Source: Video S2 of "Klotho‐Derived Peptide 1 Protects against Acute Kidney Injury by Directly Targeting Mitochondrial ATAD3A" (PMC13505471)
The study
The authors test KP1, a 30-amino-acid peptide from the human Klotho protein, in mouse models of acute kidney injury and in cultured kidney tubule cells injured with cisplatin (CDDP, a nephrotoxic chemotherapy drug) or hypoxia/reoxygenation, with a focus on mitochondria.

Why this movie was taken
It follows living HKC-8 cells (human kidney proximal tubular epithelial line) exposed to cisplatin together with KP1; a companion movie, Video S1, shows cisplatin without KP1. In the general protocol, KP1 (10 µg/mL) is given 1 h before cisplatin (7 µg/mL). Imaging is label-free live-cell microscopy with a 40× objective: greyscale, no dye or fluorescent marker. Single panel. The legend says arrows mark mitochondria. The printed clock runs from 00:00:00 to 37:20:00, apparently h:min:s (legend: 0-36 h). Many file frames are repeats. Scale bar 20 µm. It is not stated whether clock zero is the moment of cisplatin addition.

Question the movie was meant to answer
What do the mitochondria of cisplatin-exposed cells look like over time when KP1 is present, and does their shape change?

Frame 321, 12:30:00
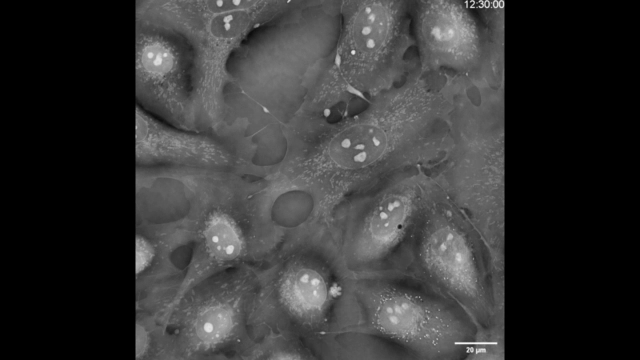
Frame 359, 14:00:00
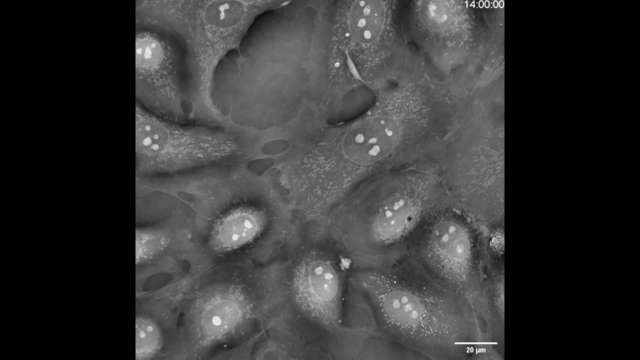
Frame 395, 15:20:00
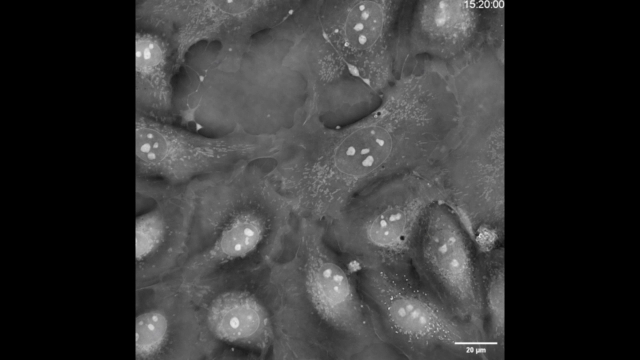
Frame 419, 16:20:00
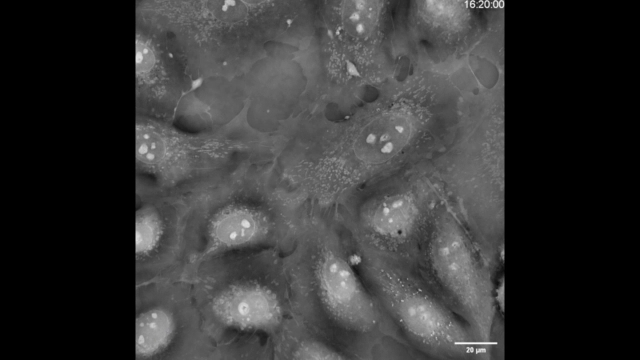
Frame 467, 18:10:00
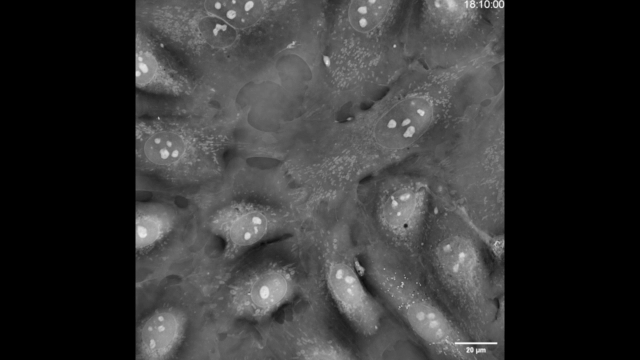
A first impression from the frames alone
Expelled-looking material is remodelled for hours and comes to lie beside the cell that later dies. Frames: a juxtanuclear hollow disappears as lumps appear outside at about 11:40-12:00. The source cell survives. The cluster is elongated by 19:10, angular by 20:10, and lies against the future dying cell by about 24:40, then moves along it. Inference: this could be vacuole discharge, large-vesicle extrusion resembling exopher release, or blebbing followed by mechanical reshaping between cells. Whether it contains damaged mitochondria or contributes to the neighbour's death is unknown, and proximity may be coincidence.

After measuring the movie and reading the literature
Kidney cells shed large lumps and survive
In two movies of cisplatin-treated kidney cells, one with and one without KP1, four living cells each shed a lumpy body several micrometres wide and stayed alive; one of the four bodies then seemed to be taken up by a neighbour, which later divided.

What cannot be tested comes first: the movies are single-plane and label-free, with no membrane or lysosome marker and no untreated control. Whether a body is truly inside a cell, what it contains, and whether cisplatin or KP1 causes its release are open.

The observation holds. In the KP1 movie a thick, living cell carries a dark hollow near its nucleus from about 08:00. At 11:30 the hollow is at the right of the nucleus, at 11:40 a lumpy bulge sits there, and at 11:50 a bright body lies outside. The hollow's apparent crossing of the nucleus is mostly nuclear rotation: its net shift in the nuclear frame is only about 4 um. The source cell is intact at the end. The body is squeezed between two cells, reaching an aspect ratio of 6.6 at about 19:10 before becoming compact again. It reaches the granule-rich cell by about 24:40 and stays along it until that cell rounds up at 33:50.

The companion movie without KP1 shows three more releases. Altogether 4 of 4 source cells outlive release, and one divides. In one of the four, a similar inclusion is already in the mother at clock zero. Its body waits outside about eight hours, then appears to enter a neighbour, moves with that cell's nucleus, is present during mitosis and ends in one daughter. It measures 40-48 um2 before and about 6 um2 after, with a gap in tracking. A second body stayed outside and did not shrink while tracked; the other two give no clear uptake.

My best explanation is expulsion of a phagosome-like inclusion, at about 45%. Against it, prior engulfment was proven in none of four events and a clear hollow preceded only one. Exopher-like shedding of own material fits the two granular bulges better, and debris riding on the surface remains possible, particularly as the hollow turned with the nucleus.

A link to the neighbour's death is not supported: one touched cell died, while others touched or carrying such bodies lived or divided.

The text and supplement I read discuss only mitochondrial shape. Fig. 9a shows this experiment but could not be opened. Release followed by uptake is known for fungi in macrophages and for worm exophers. What is left as new is a small set of events in human tubule-line cells, one with apparent re-uptake, worth testing with membrane and lysosomal markers.

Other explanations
Exopher-like extrusion of the cell's own material, 30%. For: granular bulges in S1-B and S1-C, B necking off; 4 of 4 source cells survive. Against: the fluid-dark pocket in S2 and the earlier inclusion in S1-A. Different events may have different causes. Content not testable.

Debris pressed into or riding on the cell surface, never inside, 18%. For: one plane; the S2 hollow turns with the nucleus, as a surface dent could; debris seen beside that cell earlier. Against: in S1-A the body follows the nucleus for hours and goes with one daughter.

Ordinary blebbing or partial apoptosis, 6%. Against: no source cell rounds and dies; one divides.

Drift-in or precipitate, 1%. Against: in S2 the body appears where the hollow was 10 min earlier, and it deforms reversibly.

Contribution to the neighbour's death, below 10%: 1 touched cell died, about 9 h after contact; the S2 source cell was touched for hours and lived, the S1-A recipient divided, and cells near S1-B were alive at the end. Contacted and uncontacted cells were not systematically counted.

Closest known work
Nearest opened: PMC9302974 (passages): Cryptococcus moves between macrophages by non-lytic exocytosis followed by uptake. Same: release from a live cell, then uptake. Differs: fungus-driven, macrophages.

PMC10023159 (opened, passages): C. elegans neurons extrude exophers several um wide, engulfed by neighbouring hypodermis; cites cardiomyocyte exophers. Same: large extrusion, neighbour uptake. Differs: worm neurons, own-cell cargo.

Abstract openings only: PMC2535564 (uneven phagosomal cargo at macrophage division), PMC2796722 (exocytosis of indigestible material), PMC9977505 and PMC10326073 (lysosomal exocytosis in kidney tubule cells, much smaller scale), PMC13350932 (ELMO1 efferocytosis in nephrotoxin AKI).

Left as new: 4 releases of large bodies by living human tubule-line cells, and one apparent re-uptake followed by division. Ten searches of titles and abstracts in open papers found no such report; this is not proof of absence.

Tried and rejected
Drift-in: rejected for S2 by 10-min images. Intranuclear hollow: unlikely, since it starts outside the nuclear outline, but it co-rotates with the nucleus. Active transport across the nucleus: not supported, net 4 um in the nuclear frame. KP1-specific effect: not supported, 1 event with KP1 and 3 without, one field each, rates not comparable. Contact kills: not supported. General relay between cells: narrowed to 1 of 4 bodies. Limits: S1-A tracking failed from 10:50 to about 16:30 and sizes after frame about 700 are unreliable; S1-B area did not shrink (about 63-86 um2) up to frame 385, then tracking failed and it was followed by eye; survival of the sources of A and C was judged in sampled frames. The lumpy body at the right edge of S2 enters from outside, origin unknown.

